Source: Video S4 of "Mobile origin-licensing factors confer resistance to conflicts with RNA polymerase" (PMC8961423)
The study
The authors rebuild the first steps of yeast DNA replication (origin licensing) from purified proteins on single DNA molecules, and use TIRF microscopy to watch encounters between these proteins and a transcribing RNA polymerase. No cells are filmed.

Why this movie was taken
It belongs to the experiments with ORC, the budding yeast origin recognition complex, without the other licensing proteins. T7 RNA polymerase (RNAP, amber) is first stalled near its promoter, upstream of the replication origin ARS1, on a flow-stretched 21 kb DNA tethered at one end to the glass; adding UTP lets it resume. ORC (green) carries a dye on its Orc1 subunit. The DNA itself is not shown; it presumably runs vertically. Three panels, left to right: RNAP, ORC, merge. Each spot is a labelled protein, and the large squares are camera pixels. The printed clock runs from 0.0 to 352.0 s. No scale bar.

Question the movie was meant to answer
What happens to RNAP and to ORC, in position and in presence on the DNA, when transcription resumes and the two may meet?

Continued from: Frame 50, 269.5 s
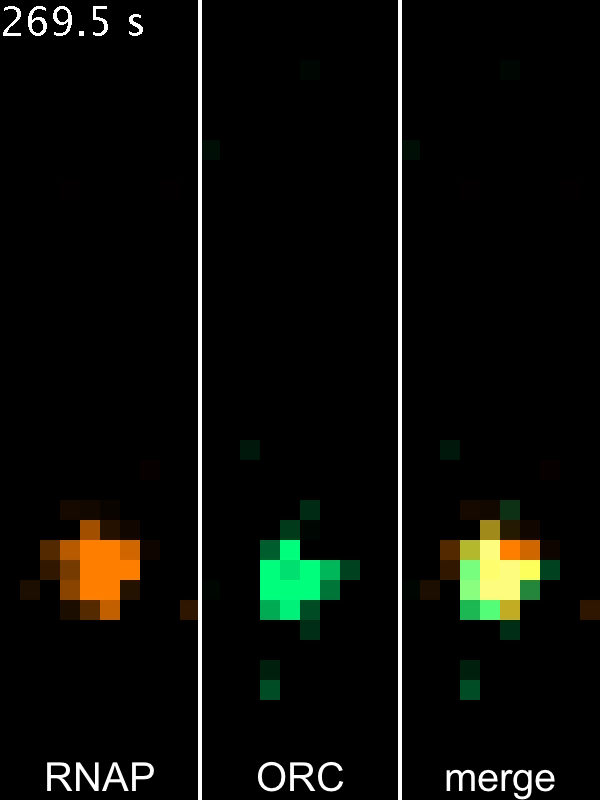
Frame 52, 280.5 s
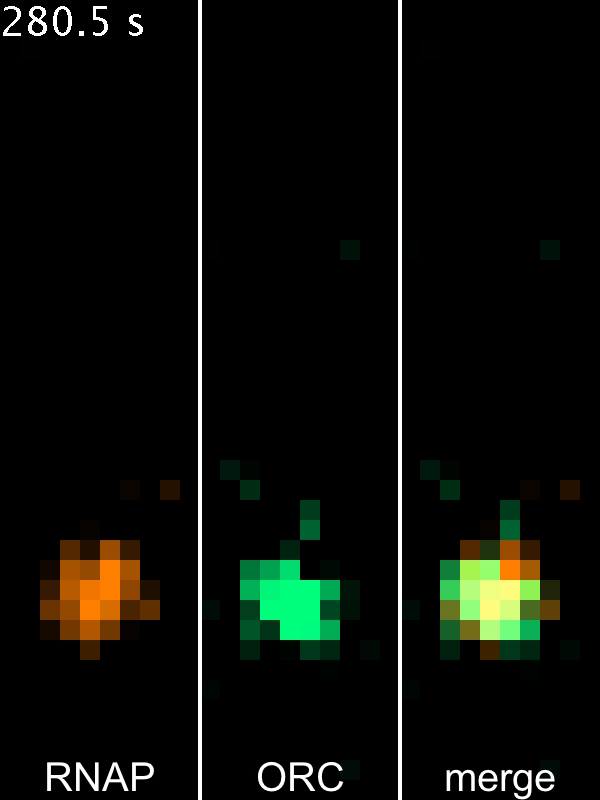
RNAP is still transcribing and ORC still moves with it, now for about 230 s since they met. Over these 11 s both advance roughly one camera pixel downstream, within the usual pace, so the motor is not visibly stalling against its load.

ORC's lead shrinks to about a fifth of a pixel at 275 s and returns to roughly half a pixel by 280.5 s. The change is no larger than localisation scatter, so it neither shows ORC slipping ahead nor rules out a fixed mismatch between channels. The lead therefore remains weak evidence for their order.

ORC is weaker at 275 s and bright again by 280.5 s, so it remains bound. RNAP's signal is more spread at 280.5 s but no weaker in total, so nothing suggests release. The weak ORC-channel pixels just upstream hold no fixed position, so they do not show bypass.

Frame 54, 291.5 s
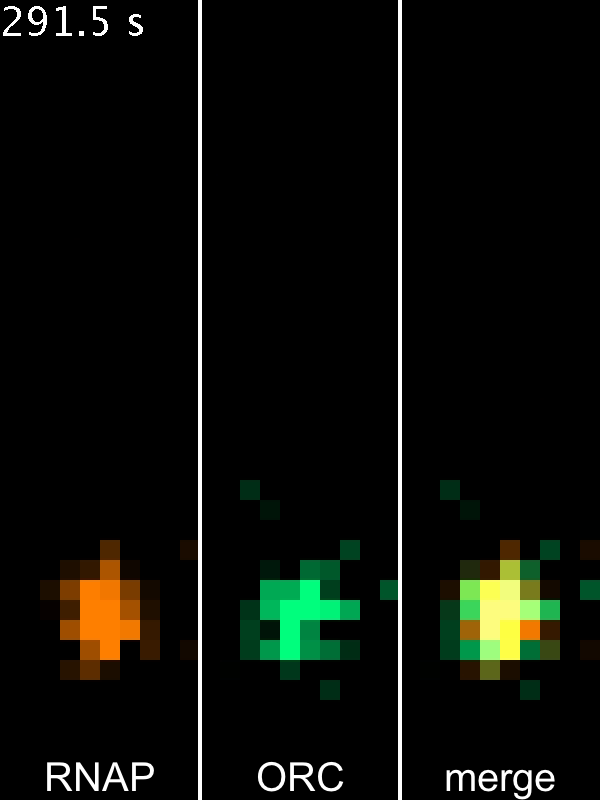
RNAP is still elongating with ORC beside it, now about 240 s after they met. RNAP advances about one camera pixel downstream, mostly after 286 s. ORC hardly moves by 286 s and then shifts by roughly half a pixel. The pace remains within its earlier range, so ORC's load is not visibly stalling the motor.

ORC's half-pixel lead at 280.5 s narrows to about a third of a pixel at 286 s, and the two centres are level along the DNA at 291.5 s. RNAP closing on ORC this way could mean it takes up a small gap before pushing again, but the change is within localisation scatter. The case for pushing therefore rests on their long joint travel, not on a resolved order.

RNAP's signal is compact at 286 s, so the spread at 280.5 s did not last. ORC's signal is more ragged at 291.5 s, but its total is undiminished and it stays centred on RNAP, so there is no sign of loss.

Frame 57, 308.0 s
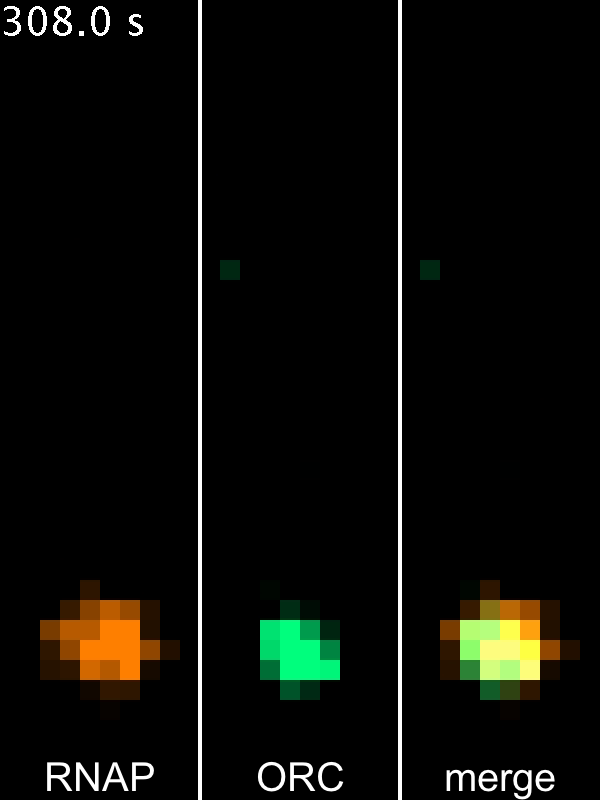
RNAP is still elongating and ORC still slides with it, nearly 260 s after they met. RNAP advances roughly one and a half camera pixels downstream, slowly at first and a little more in each later step, though that acceleration is within scatter. ORC moves slightly further, so the small shift at 291.5 s was not the start of ORC stalling.

ORC's centre lies ahead by about half a pixel at 297, 302.5 and 308 s. That fits ORC being pushed from in front, but localisation scatter and a slight mismatch between channels could also produce it.

ORC is weak at 297 s and bright and compact beside RNAP from 302.5 s, so the ragged signal at 291.5 s was not loss. The pair has now travelled about twenty-three pixels without a lasting stop, so any ORC-binding sequences it has crossed probably cannot re-anchor ORC against the motor.

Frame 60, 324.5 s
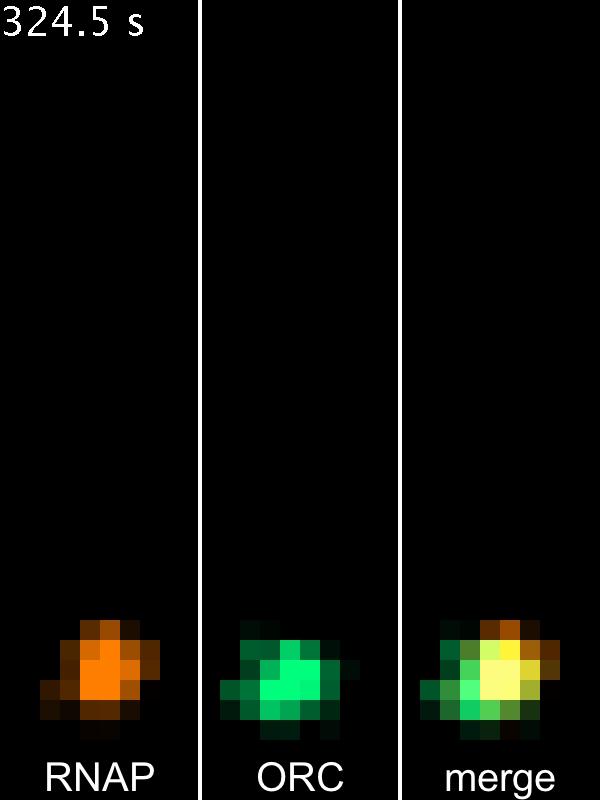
RNAP is still transcribing and pushing ORC, about 275 s after they met, and the slight speeding up suggested at 308 s was not sustained. RNAP advances nearly one and a half camera pixels in 16.5 s and ORC slightly more. Both shift about half a pixel by 313.5 s, barely move by 319 s, then advance further by 324.5 s. Such uneven steps could reflect a short pause, but are within localisation scatter. In single-molecule force work, T7 RNAP keeps elongating against loads of around 10 pN, so a sliding ORC need not slow it noticeably.

ORC stays ahead by a third to two-thirds of a pixel throughout, consistent with being pushed from behind but still not a resolved order. ORC is somewhat dimmer at 313.5 and 319 s while RNAP stays bright, then recovers beside it by 324.5 s, so blinking or noise again explains the dip better than ejection. No ORC signal remains upstream to suggest bypass.

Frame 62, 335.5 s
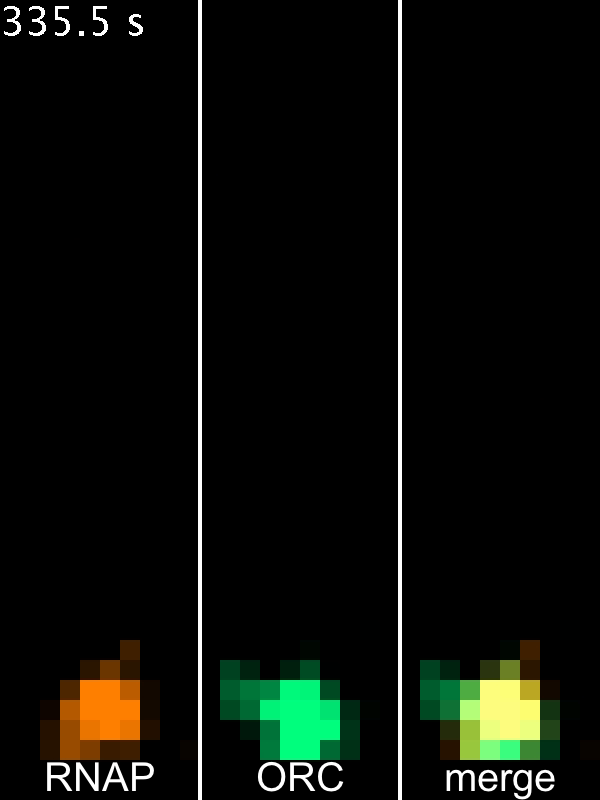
RNAP is still elongating and ORC still travels with it, about 285 s after they met. Both proteins jump about one and a half camera pixels downstream by 330 s, the largest joint step so far, and then add about half a pixel by 335.5 s, which is the usual amount. The jump comes after a slow stretch, so it may be catching up or localisation scatter, and the DNA itself could have shifted since both signals moved together. There is no sign of a stall yet, although the cropped field now cuts off the downstream edge of both signals and makes their centres less certain.

ORC is bright at both later times and its centre lies about a third of a pixel ahead, as it has on average throughout, so the order remains unresolved. The faint ORC-channel signal to one side lies off the DNA axis and does not suggest bypass. Neither protein has been lost, so ORC probably still holds the duplex in a mobile grip after about twenty-seven pixels of joint travel.

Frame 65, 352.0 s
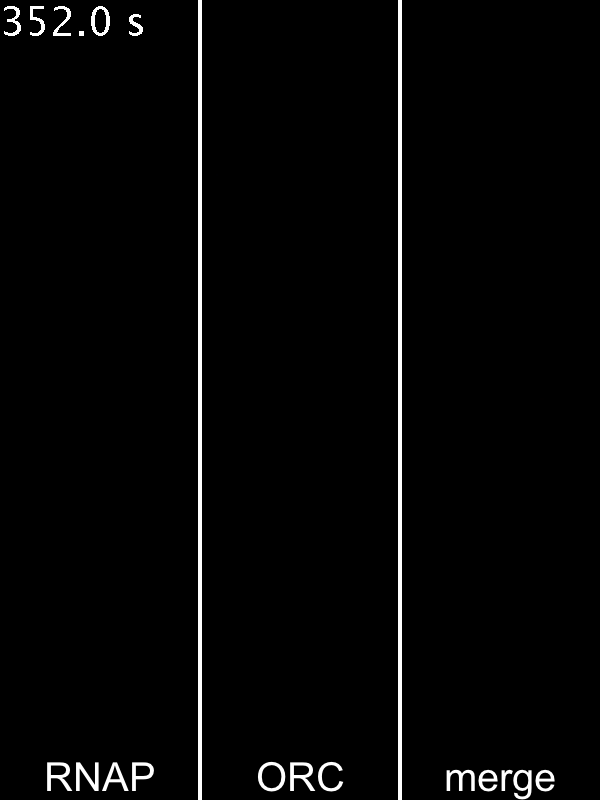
ORC's signal is lost first and RNAP's follows, ending the joint travel. ORC is bright at 335.5 s but absent beside RNAP at 341 and 346.5 s, whereas earlier dips recovered beside RNAP. RNAP persists at a third to two-fifths of its brightness and disappears by 352 s. From 335.5 to 346.5 s RNAP advances by no more than a tenth or so of a camera pixel, where its usual pace would have carried it about one pixel, so transcription has halted with RNAP about twenty-nine pixels from its start.

A stop at a particular place on the template is the likeliest reason. In a companion movie an RNAP that passed ORC travelled at a similar speed and vanished after about the same distance, and in another, Mcm2-7 complexes swept along by RNAP came to rest there and stayed. If the templates match, that points to a terminator, where RNAP pauses and releases, more than to a free DNA end, from which the rings would be expected to slide, or to bleaching by chance. ORC's earlier loss would then mean that its sliding grip does not hold once pushing stops. RNAP's dimming as ORC vanishes leaves room for a shared change in the DNA or illumination, and dye loss is not excluded.

Either way, ORC travelled with RNAP for about 280 s without visible bypass, and was not ejected when they met.

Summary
T7 RNAP uses NTP hydrolysis to move along the template, while ORC grips DNA at preferred sites and partly encircles it. At 0 s both proteins were bound, about three camera pixels apart, with ORC presumably near ARS1. RNAP only jittered until about 33 s, then advanced while ORC stayed roughly in place. It reached ORC by about 49.5 s, and ORC began to move shortly after 55 s. Both then travelled the same way for about 280 s, some twenty-seven pixels, at a nearly constant pace, their centres usually within half a pixel along the DNA (137.5, 220.0 and 280.5 s). ORC dimmed repeatedly but recovered beside RNAP, so blinking or noise is likelier than unbinding. The simplest explanation is that RNAP breaks ORC's sequence-specific contacts and pushes it in a looser, probably encircling grip. RNAP halted after 335.5 s. ORC's signal was absent at 341 s and RNAP's by 352 s, and neither returned beside this path in the rest of the recording. Release at a terminator or DNA end is likelier than bleaching.

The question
When transcription resumed, RNAP moved downstream, reached ORC and apparently pushed it along the DNA. ORC neither stopped RNAP for long nor was ejected on meeting, and no lasting ORC signal stayed behind. The movie answers clearly for position and presence: the signals are separate at 0 s, together by 49.5 s, and far downstream together at 137.5, 220.0 and 280.5 s. A companion movie shows what bypass looks like: RNAP moves on at a similar speed while ORC stays at its site throughout. The answer is only partial for mechanism. Contact is unresolved. ORC's centre leads by about 0.3 pixel on average, but it is offset sideways by as much, so a channel mismatch could explain the lead. The DNA is unseen, though ORC's stillness during RNAP's first advance argues against drift. One molecule cannot give frequencies.

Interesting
1. RNAP's pace barely changes on meeting ORC: about 0.09 pixels per second both on approach and during joint travel, and about 0.10 for the RNAP that passed ORC in the companion movie. Displaced ORC may offer little drag. Moderately sure, given coarse positions and few molecules. Test: compare speeds with and without ORC on many molecules, with optical tweezers measuring force.

2. ORC stays with RNAP for more than 280 s without Cdc6 and never visibly re-anchors, whereas in optical-trap work labelled ORC on DNA typically lasted 5 to 20 s (PMC7998030). Without Cdc6 the ring gap is filled by part of Orc2 (PMC8222357). This ring may suffice, RNAP contact may help, or buffer may explain the difference; rapid exchange is not excluded. Fairly sure of retention, unsure of the cause. Test: push ORC with an unrelated motor, use ORC mutants with weakened DNA contacts, and add Cdc6, Cdt1 and Mcm2-7 afterwards to see whether displaced ORC still licenses.

3. RNAP halts about twenty-nine pixels from its start, ORC vanishes, then RNAP. In companion movies RNAP is also lost, and pushed Mcm2-7 comes to rest and stays, at about the same distance. This suggests a fixed stop such as a terminator, where ORC falls off but Mcm2-7 remains. Moderate confidence for a fixed stop, low for ORC unbinding rather than dye loss. Test: move or delete the terminator, stain the DNA, and measure bleaching rates.

